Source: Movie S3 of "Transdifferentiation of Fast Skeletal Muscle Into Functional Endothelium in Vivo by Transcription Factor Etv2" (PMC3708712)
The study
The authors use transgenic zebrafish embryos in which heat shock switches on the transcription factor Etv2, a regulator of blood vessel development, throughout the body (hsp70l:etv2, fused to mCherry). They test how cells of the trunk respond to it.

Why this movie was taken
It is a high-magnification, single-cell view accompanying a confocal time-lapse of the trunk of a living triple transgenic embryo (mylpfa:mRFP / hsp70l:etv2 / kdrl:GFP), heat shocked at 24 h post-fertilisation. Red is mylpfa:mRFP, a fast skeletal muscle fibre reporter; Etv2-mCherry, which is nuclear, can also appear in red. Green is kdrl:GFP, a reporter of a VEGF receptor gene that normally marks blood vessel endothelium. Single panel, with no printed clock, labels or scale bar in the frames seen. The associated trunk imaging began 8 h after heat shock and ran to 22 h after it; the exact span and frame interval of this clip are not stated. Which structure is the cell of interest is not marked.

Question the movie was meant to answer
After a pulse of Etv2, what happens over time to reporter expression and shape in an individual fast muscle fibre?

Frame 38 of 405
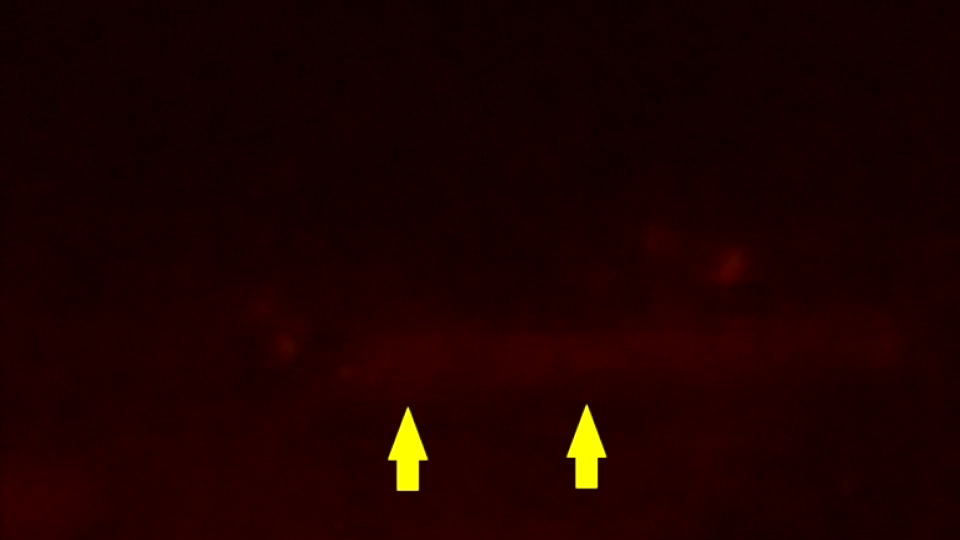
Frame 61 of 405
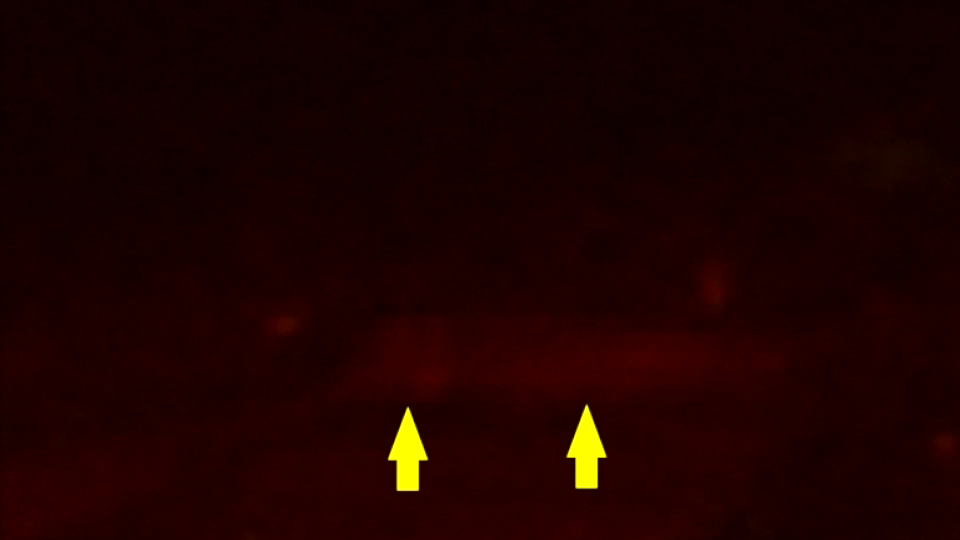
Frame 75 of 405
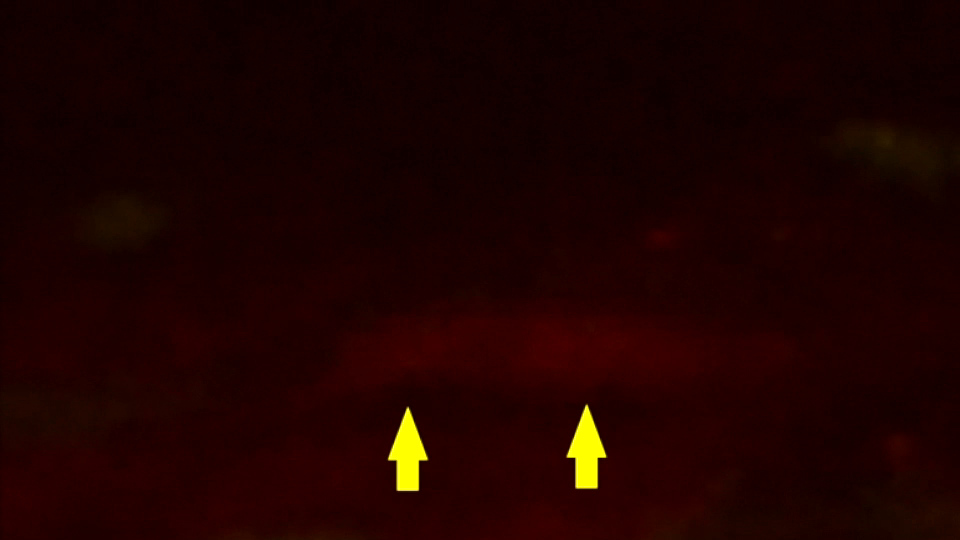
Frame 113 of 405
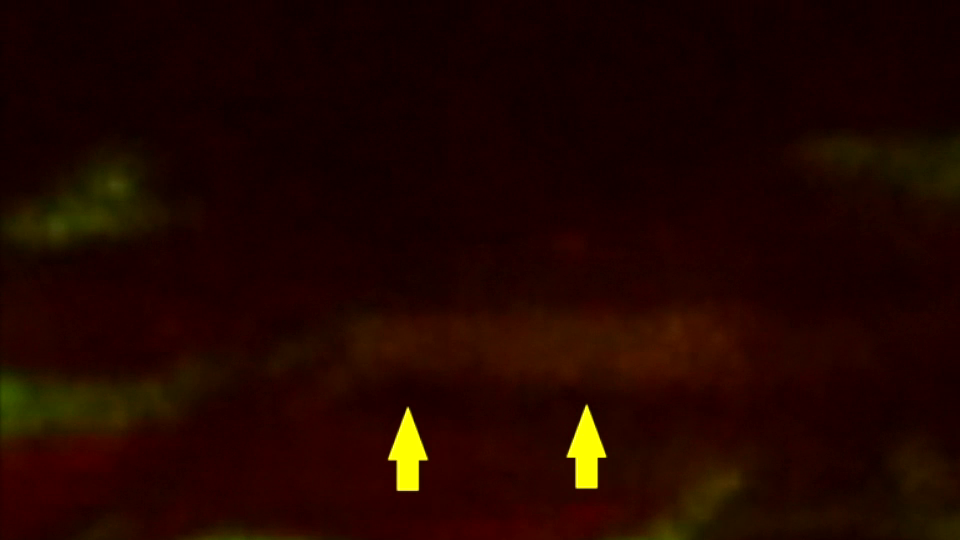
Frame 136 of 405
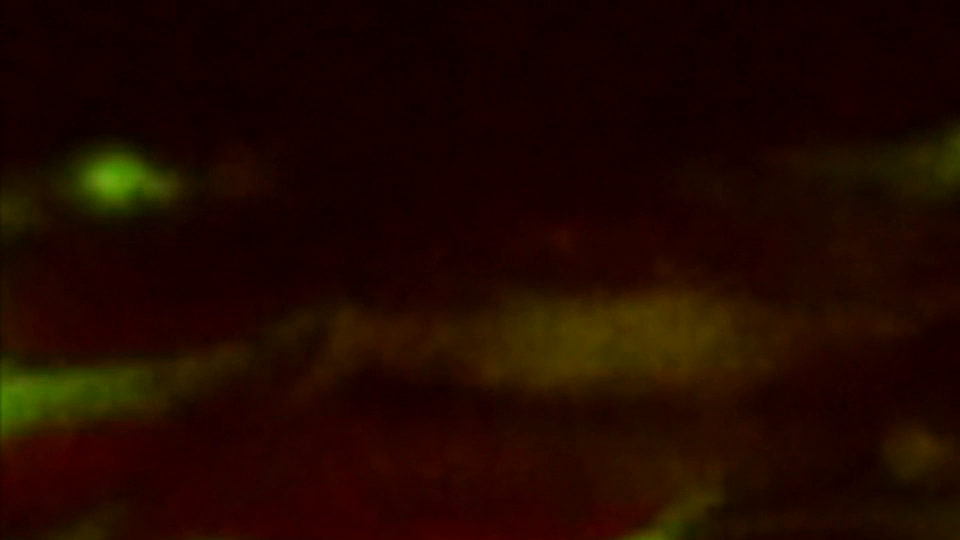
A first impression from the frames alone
The converted cell's contact site sits where the fibre originally ended, so the link may be inherited from a muscle attachment rather than newly found. Seen: the band's end by the first arrow lies close to the place where the fork (136-174), the knob (from 185) and the neck tip later sit. Both neighbours approach this place from the far side. The knob stays roughly in place while the body swells, collapses and rebuilds. Known: fast fibres end at somite boundaries on a laminin/fibronectin-rich matrix, face fibres of the next somite across it, and intersegmental vessels run along these boundaries. Inference: the neighbours may be converted or responding fibres of the adjacent somite, and the 'endothelial' connection may grow from the old end-to-end arrangement, with the myoseptum acting as both anchor and template. The notes treat the link as new contact-seeking and do not consider this. The faint starting outline limits certainty.

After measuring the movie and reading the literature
Converted muscle cell keeps one old end
In one filmed zebrafish muscle fibre turning into a vessel-like cell, the left end stayed near where the fibre originally ended; one of its two links to neighbours may date from the muscle arrangement, while the other appeared later.

The tests that would settle this claim could not be run: there is no boundary marker, no membrane or depth information, and no labelling of single fibres across a boundary. What follows concerns one cell, one end and two neighbours.

A fast fibre normally spans a myotome and is anchored at both ends (PMC2543113). The first reader proposed that this converted fibre joins its neighbours at its old end. The position holds: the red band's left edge lies at x=325-368 in 14 of 15 early time points, the fork at 345-364 and the knob at 300-343 through frame 317, all within about a tenth of the fibre's length, while the body's edge retreats 160-280 px. The knob is not immobile. It moves about 48 px in y after drift correction, and the tracked point jumps between frames 209 and 216. The end looks left behind by a retreating body; that it is anchored is inferred.

Of the two links, one fits inheritance and one does not. The lower bridge is 13-25% of its neighbour's brightness through frames 81-148, while the neighbour brightens elevenfold, as a pre-existing taper would be. But the ratio is 4% at frames 66-75, near the clipped floor, and climbs after 156, so growth is not excluded, and the link later weakens. The upper path reads under 5 until frame 178 though that neighbour is already bright, then 15.6 at 186 and about 50 from 304. This looks newly grown, with a focus change as a caveat.

Movie S2 offers one measured junction. One partner's tip lies within 13 px of the predicted boundary in 10 of 16 frames and 24-54 px away in six; the other partner's green begins 30-45 px short and fills in. A width-based measure missed the prediction by 30-55 px. Five control frames show no ectopic links. Figure S11 shows a converted cell reaching past a myotome edge, so ends need not stay put.

Figure 3C already draws this cell with a fork at the same end, but the passages I read speak only of shape change, long processes and new contacts. Figure S10 was not opened. The searches found no paper describing converted cells reusing muscle ends. What is left as new is a modest reading of a published cell: an end retained, one link possibly inherited, one new. The myoseptum as anchor or template remains an untested idea.

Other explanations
(a) Newly grown contact. Upper link (1 of 2): ~0.8; appears at 182-186 and strengthens; the paper describes long processes and newly developed contacts. Lower link: ~0.4; for, low ratio at 66-75, later rise, and the Movie S2 gap filling from 14 to 101 over frames 22-37, 30-45 px headward of the boundary; against, near-constant ratio 81-148.
(b) Overlap in projection without contact: ~0.25, cannot be excluded; Figure S8's orthogonal views show fibres overlapping in depth.
(c) Fork or knob belongs to a neighbour: ~0.15. Against: bright bar on the band's own end at frames 116-127, and Figure 3C's outline includes the fork. For: the 209-216 jump.
(d) Drift, repeated frames or display: ~0.05 for the coincidence in x (drift <=13 px; held or blended frames). GFP is clipped at zero, so nothing can be said about the lower bridge before ~frame 81.

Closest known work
Nearest opened: PMC3708712 (source). Same cell, outline with the fork in Figure 3C, conversion and new processes. Left as new: the stated reading that the fibre's own end becomes the joining site, in one cell.
PMC2543113 (opened, selected passages): fast fibres anchor both ends at the myotendinous junction, helped by laminin. Same: ends at the boundary; differs: no conversion.
PMC7271194 (opened, selected passages): Etv2-deficient vascular progenitors become muscle; reverse direction.
PMC4852425, PMC6955687, PMC3951490 (abstracts only): matrix at the fish myotome boundary; no conversion.
PMC10495111 (abstract only): somite-derived endothelial cells migrate to the aorta.

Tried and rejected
Locating the Movie S3 field inside S2 returned no output. A fixed-window knob finder lost the knob after frame ~316; replaced by continuity tracking. Left-edge values of 472-477 at frames 119 and 134 are the bright body edge, and frames 141-156 gave none. A width-times-intensity measure put the S2 junction at x=715-740 against a predicted ~770, a disagreement of 30-55 px; I think it picked the weaker cell's taper, but it counts against an exact match. Dropped: that both links are inherited. My first version miscounted the fibre-end points (13 of 14; correct is 14 of 15) and understated the ratio's change outside frames 81-148.

